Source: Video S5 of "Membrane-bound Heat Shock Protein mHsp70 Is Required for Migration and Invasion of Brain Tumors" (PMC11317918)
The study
The authors examine Hsp70 on the surface of brain tumor cells and test whether it has a role in cell motility, using patient samples, cell lines, Hsp70 inhibitors (PES, JG98) and animal models.

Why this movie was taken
It shows automatic cell tracking before an AI recognition model is applied. The cells are a primary human glioblastoma line from one patient (TMS), in an untreated control well coated with poly-L-lysine (label TMS_contr_PL_5). Cultures contain spheroids and single cells outside them. Nuclei were stained with Hoechst 33342; software recognises nuclei and builds tracks from their positions. A grey transmitted-light view is overlaid with colour; blue is probably Hoechst, and the other colours, outlines and thin lines are probably tracking marks, but the paper gives no colour key. Single panel, 20× objective, one frame every 15 min for about 24 h; printed clock h:min:s. Scale bar 100 µm.

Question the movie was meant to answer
Which objects in the field does automatic nucleus tracking follow, and how does each move, if at all, inside and outside the spheroids?

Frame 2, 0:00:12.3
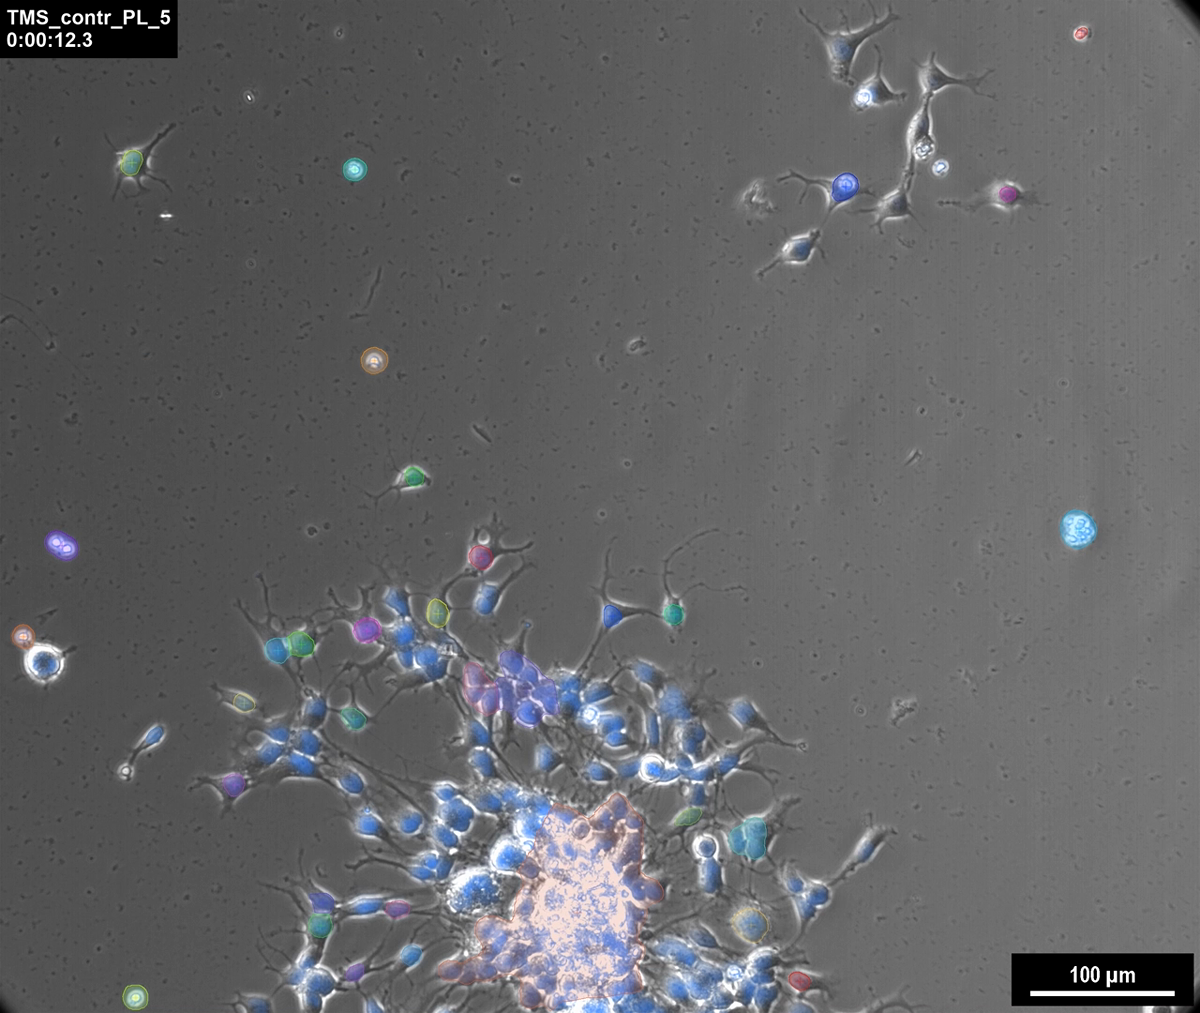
Patient-derived glioblastoma cells have spread out of a dense spheroid onto poly-L-lysine, a charged coat that holds cells without offering a specific integrin ligand. In glioma cells generally, actin-driven protrusions extend and grip, then actomyosin and microtubule motors bring the nucleus forward, so Hoechst-stained nuclei can report cell displacement, though not process movement. The study asks whether surface Hsp70 supports this motility; this well is untreated and Hsp70 is not labelled, so it shows baseline behaviour and what tracking can capture.

At the start, the spheroid is already ringed by a loose halo of cells, many sending thin, branched processes outward or to neighbours, which suggests that dispersal began before filming. A few spread cells lie far away, some in a small chain. Well-separated nuclei often carry their own outlines, but the packed core is outlined as one object and nearby clumps are merged, so single-cell movement there would be hidden. Many Hoechst-positive halo nuclei have no evident outline. The software also marks round, process-free bodies far from the spheroid, probably dead or poorly attached cells or fragments, whose displacement might be drift rather than migration. One frame cannot show who moves.

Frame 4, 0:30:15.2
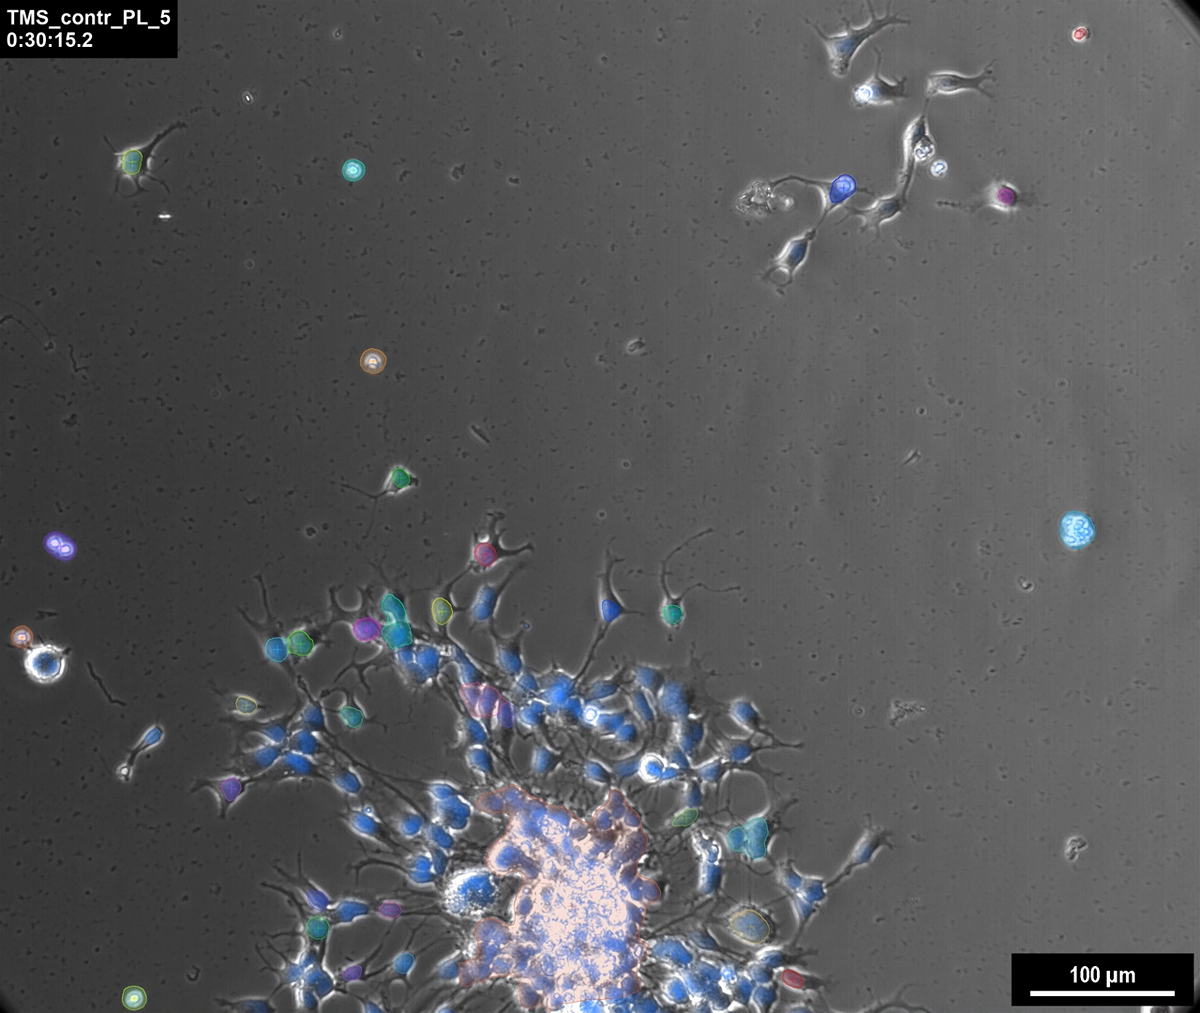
The dispersed cells are remodelling their processes faster than most of them travel. The best example is the lone tracked cell just ahead of the halo. Its nucleus advanced about 8 µm, mostly in the first 15 minutes, as its forward process lengthened considerably, which fits extension of a leading process followed by nuclear pulling, though the forces are not visible. In the distant chain, one cell's body has shifted away from its neighbour and elongated along its processes, and another has stretched and rearranged its tip. Many outlined halo cells barely moved, perhaps held by attachments to neighbours or to the coat.

The round, process-free bodies shifted only by a tiny, shared step, best read as field drift, so they are stationary for now.

The core outline now takes in adjacent cells, one halo outline went from covering one nucleus to two, and a neighbouring merged outline shrank. These changes reflect object recognition, not spheroid growth, and could create false displacement in tracks.

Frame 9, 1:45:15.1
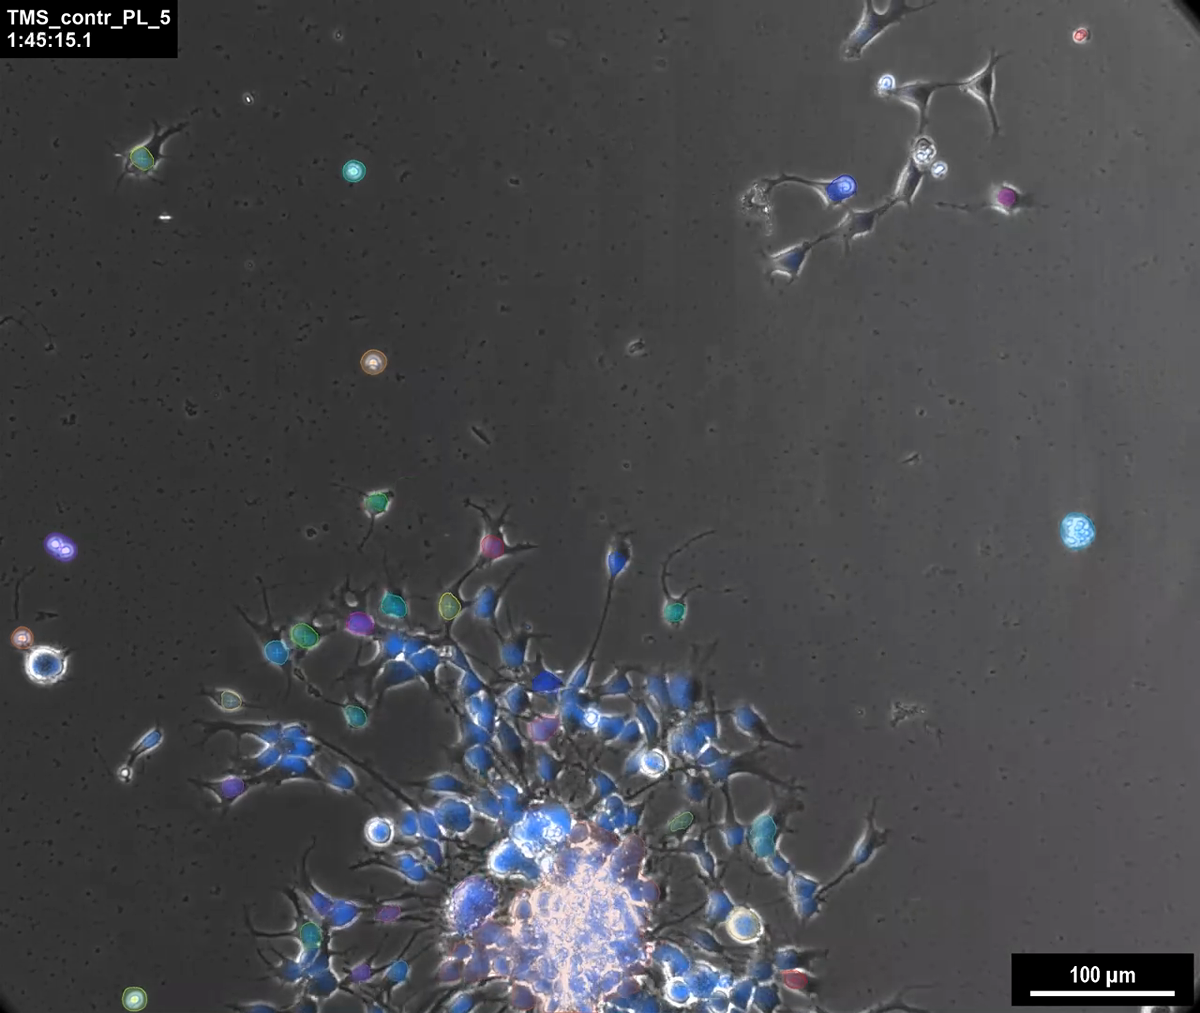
Fast migration is limited to a few cells with open coat beside them, and it is not always outward. A cell at the halo edge moved about 33 µm away from the spheroid in steady steps, its rear process stretching behind it; this fits continued traction at the front with slow rear release. The lone tracked cell ahead of the halo moved about 23 µm, but obliquely back toward the halo, along its existing processes. In the distant chain, cells slid, spread and exchanged contacts, mostly without outlines. Round, process-free bodies stayed put, so drift is negligible.

Two halo cells rounded up in place, one of them tracked, and stayed round. Mitotic rounding is possible, as are detachment or death; neither has divided.

Within the halo, a merged outline jumped about 30 µm in 15 minutes, then stayed almost still, which is probably object reassignment. The core outline also dropped a lobe still full of nuclei.

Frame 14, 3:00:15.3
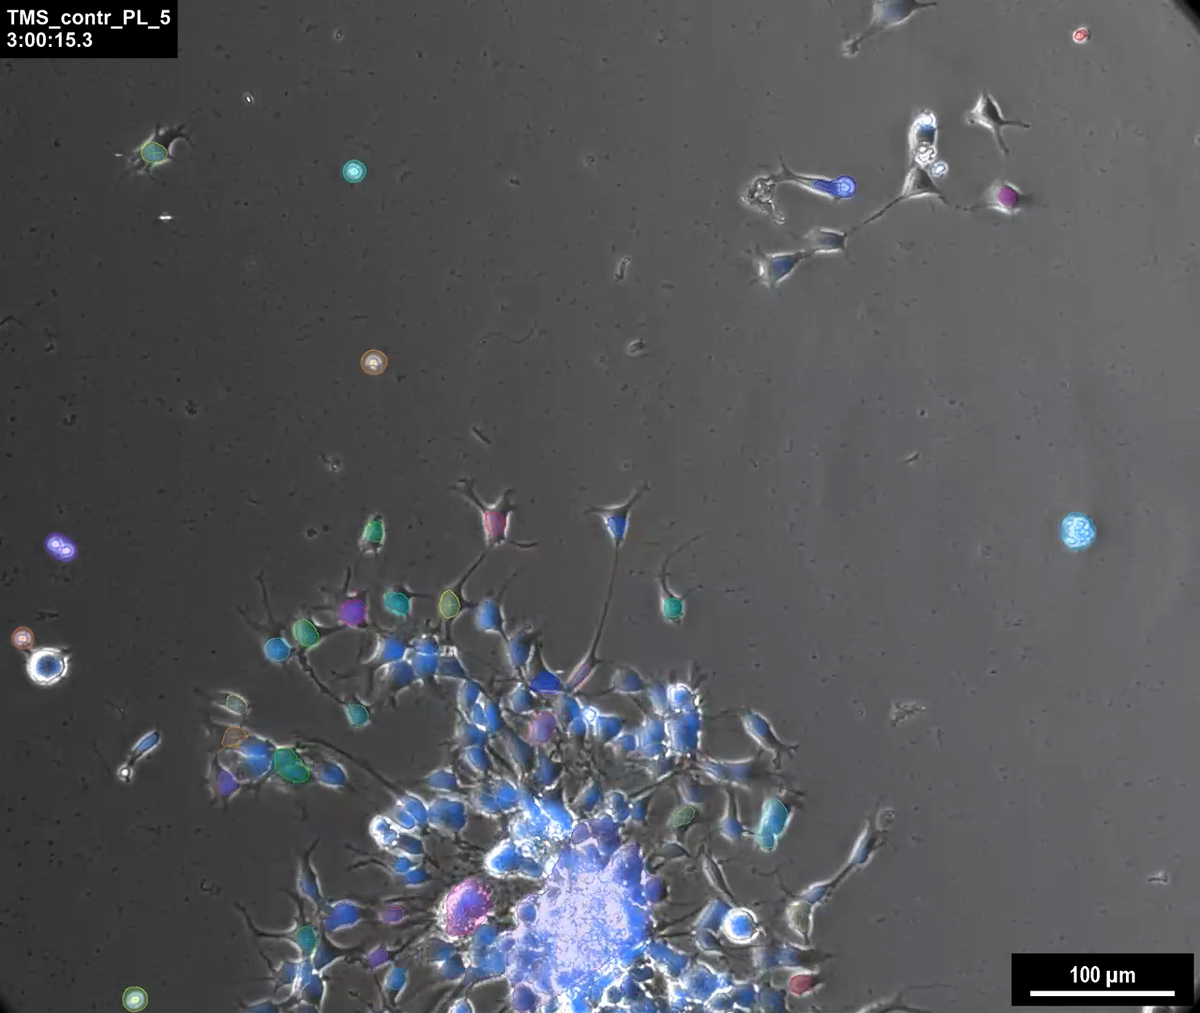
Pioneer cells at the halo edge keep pulling outward while still tethered. The leader advanced another 27 µm or so, a bit slower than before; its front forked into two branches while its long rear process held, as expected if front adhesion outpaces rear release. A second tracked pioneer along the edge moved about 16 µm outward. The lone tracked cell continued about 20 µm back toward the halo, shortening its trailing process, so movement there is still not uniformly outward. In the distant chain, one cell lost its link to its neighbour and contracted, while another slid about 24 µm, stretching the process between them.

Some halo cells are probably dividing. One that was already round at 0:00 became two touching bodies by 2:15, and these then spread. One of the cells that rounded later had elongated by 3:00 with its Hoechst signal in two masses, which suggests chromosome separation. The other rounded cell stayed round but lost its outline. Process-free bodies remained still.

The core's overlay changed abruptly and an adjacent clump gained its own marking, without matching cell movement: tracking was probably reassigned, leaving movement inside the spheroid unresolved.

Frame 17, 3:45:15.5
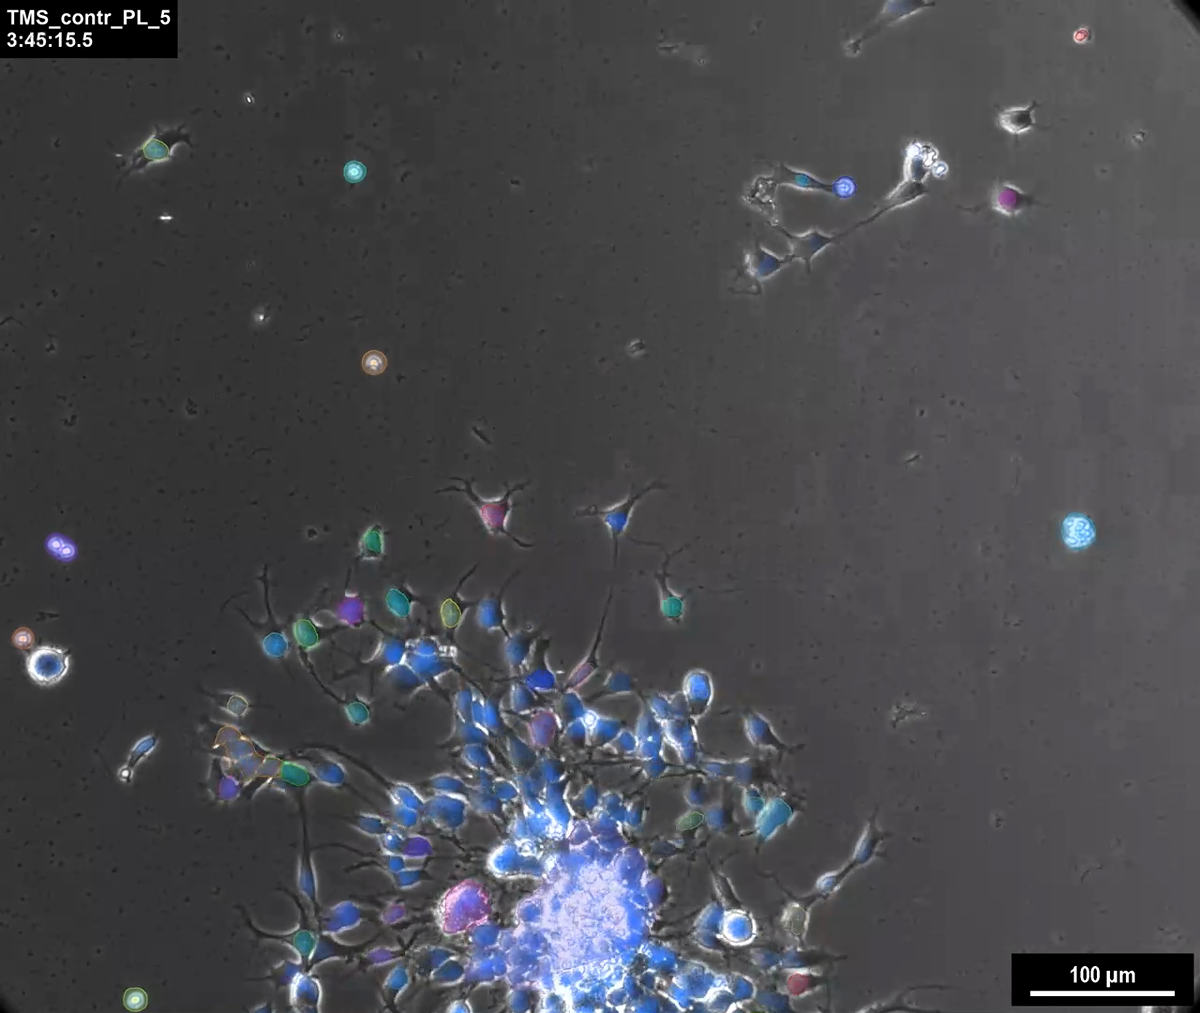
The front-running halo cells have nearly stalled while their processes keep working, so nuclear tracks now miss much of the activity. The leader advanced only about 4 µm, yet it grew another front branch and its rear process thinned. Competing front branches plus an unreleased rear could explain the pause. The tracked cell that had been returning to the halo slowed too, covering about 7 µm.

The halo cell that had elongated with two Hoechst masses became two small bodies by 3:30, and one had spread into a spindle by 3:45; no neighbour had moved in, so division fits best, after about two hours of rounding. The other rounded cell has stayed round for three hours without dividing, so it may be in a prolonged mitosis or arrested.

Elsewhere, one cell bridged about 35–40 µm of open coat to a peripheral cluster with a thin process, mostly in the first 15 minutes. In the distant chain, a body contracted toward its lower process, a link to a tracked neighbour disappeared, and the detached cell shortened and shifted about 20 µm. Another nucleus slid away from a round body and gained its own marking.

A cell at the halo rim became round, then oval. Process-free bodies remain still. The peripheral cluster's enlarged outline reflects merging of nuclei.

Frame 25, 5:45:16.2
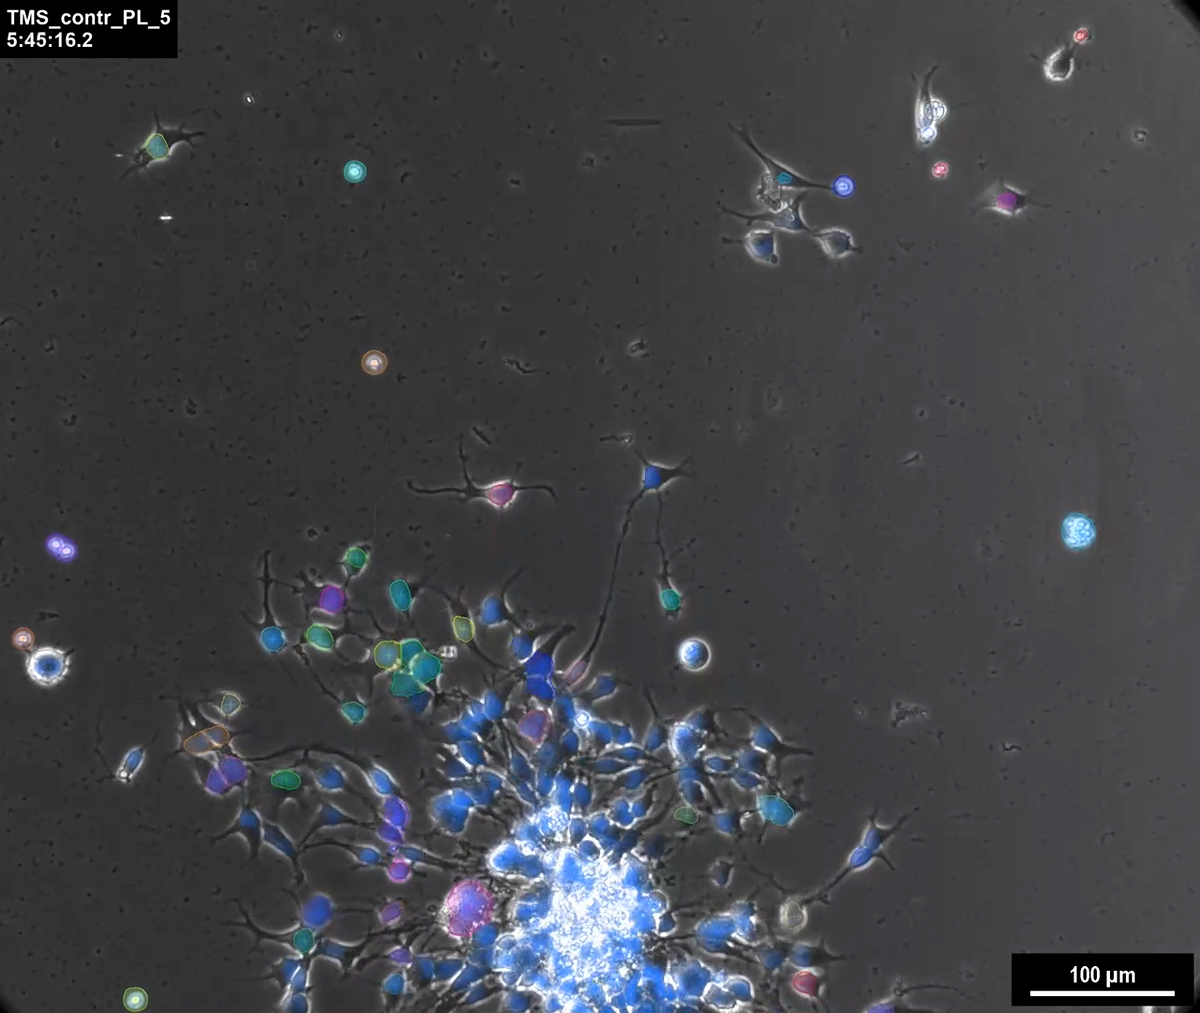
The leader has broken its stall: it advanced about 38 µm, mostly before 4:45, still trailing a rear process now roughly 135 µm long. Its forked front first narrowed to a spindle, then branched again as it slowed, so losing the competing branches probably let one front dominate. Its tracked neighbour hardly moved, yet a thin process now appears to join them.

The second tracked pioneer moved about 15 µm outward while stretching processes sideways; it is now the lone tracked cell ahead of the halo. The former lone cell drew back another 17 µm or so into the halo's margin. Far away, an unoutlined cell travelled steadily about 49 µm, missed by tracking. In the chain, another cell lost its long link and moved about 33 µm, while the small round body it left behind was outlined and stayed still.

The oval rim cell rounded, left the halo, then stopped, suggesting detachment. The older rounded cell ended about four hours of rounding at 5:00: it blebbed and by 5:15 had parted into two bodies. No neighbour moved in, so a late division is the likeliest reading.

The core lost its overlay and a halo clump gained outlines without matching movement.

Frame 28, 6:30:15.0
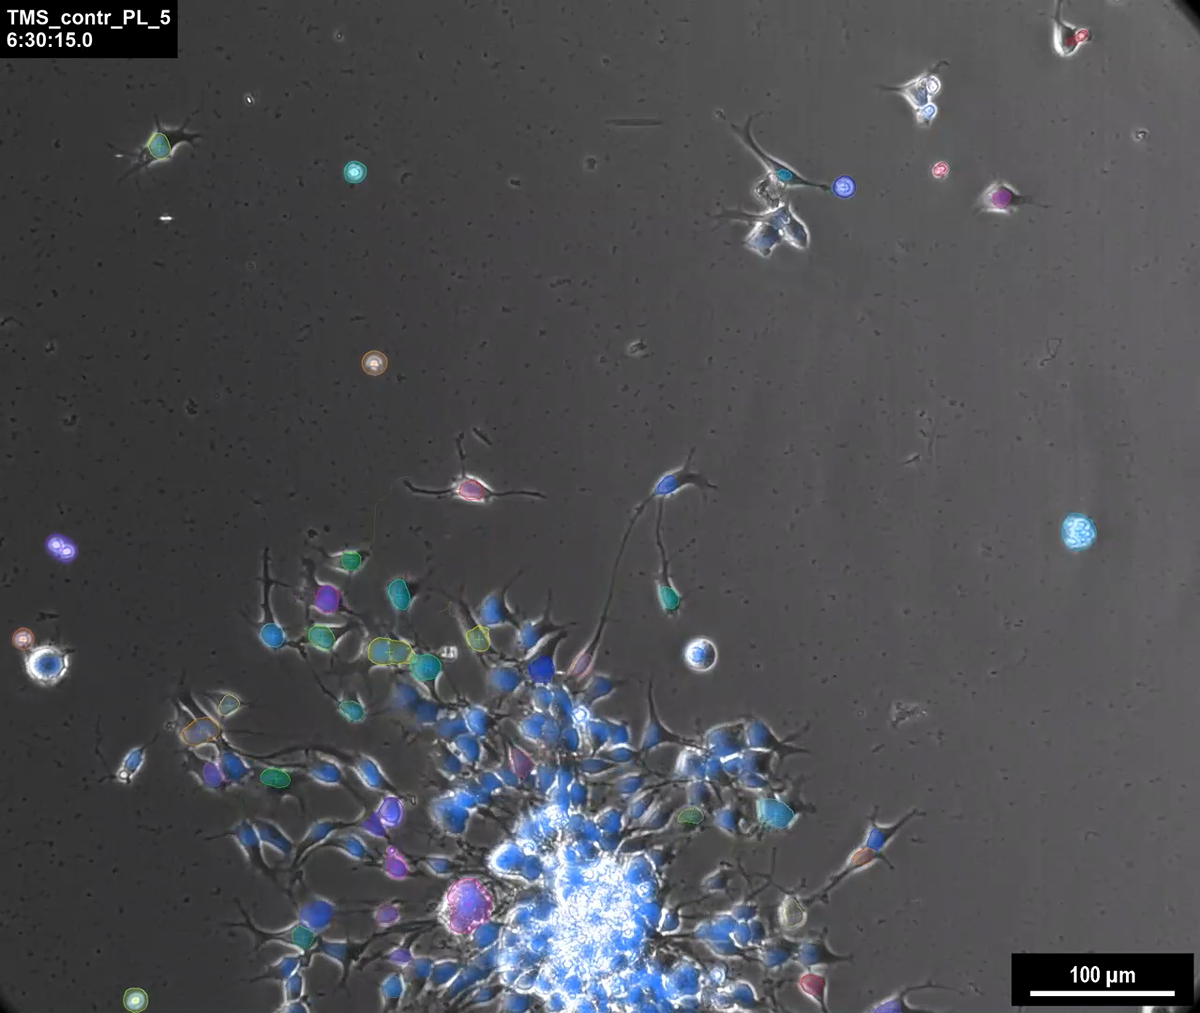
The lone tracked cell shows most clearly how a nucleus can travel without the whole cell relocating. Its body slid about 20 µm sideways along its own axis while both process tips stayed nearly in place: the process ahead shortened and the one behind lengthened. This fits nuclear translocation between anchored ends, probably driven by actomyosin or microtubule motors.

The leader lost outward persistence. It reoriented, shifted about 12 µm sideways and slightly back, and extended a new front, its long rear process still attached. Its tracked neighbour stayed still, but the joining process persists, supporting a real contact.

In the distant chain, one cell moved about 30 µm steadily into its neighbours, compacting the group with no outline following it.

At the halo's far side, a spindle now shows two nuclei, one newly outlined. No rounding preceded this, so overlapping cells are likelier than division. The detached rim cell remains round. A large halo outline dropped some nuclei, while another merged two, without matching migration.

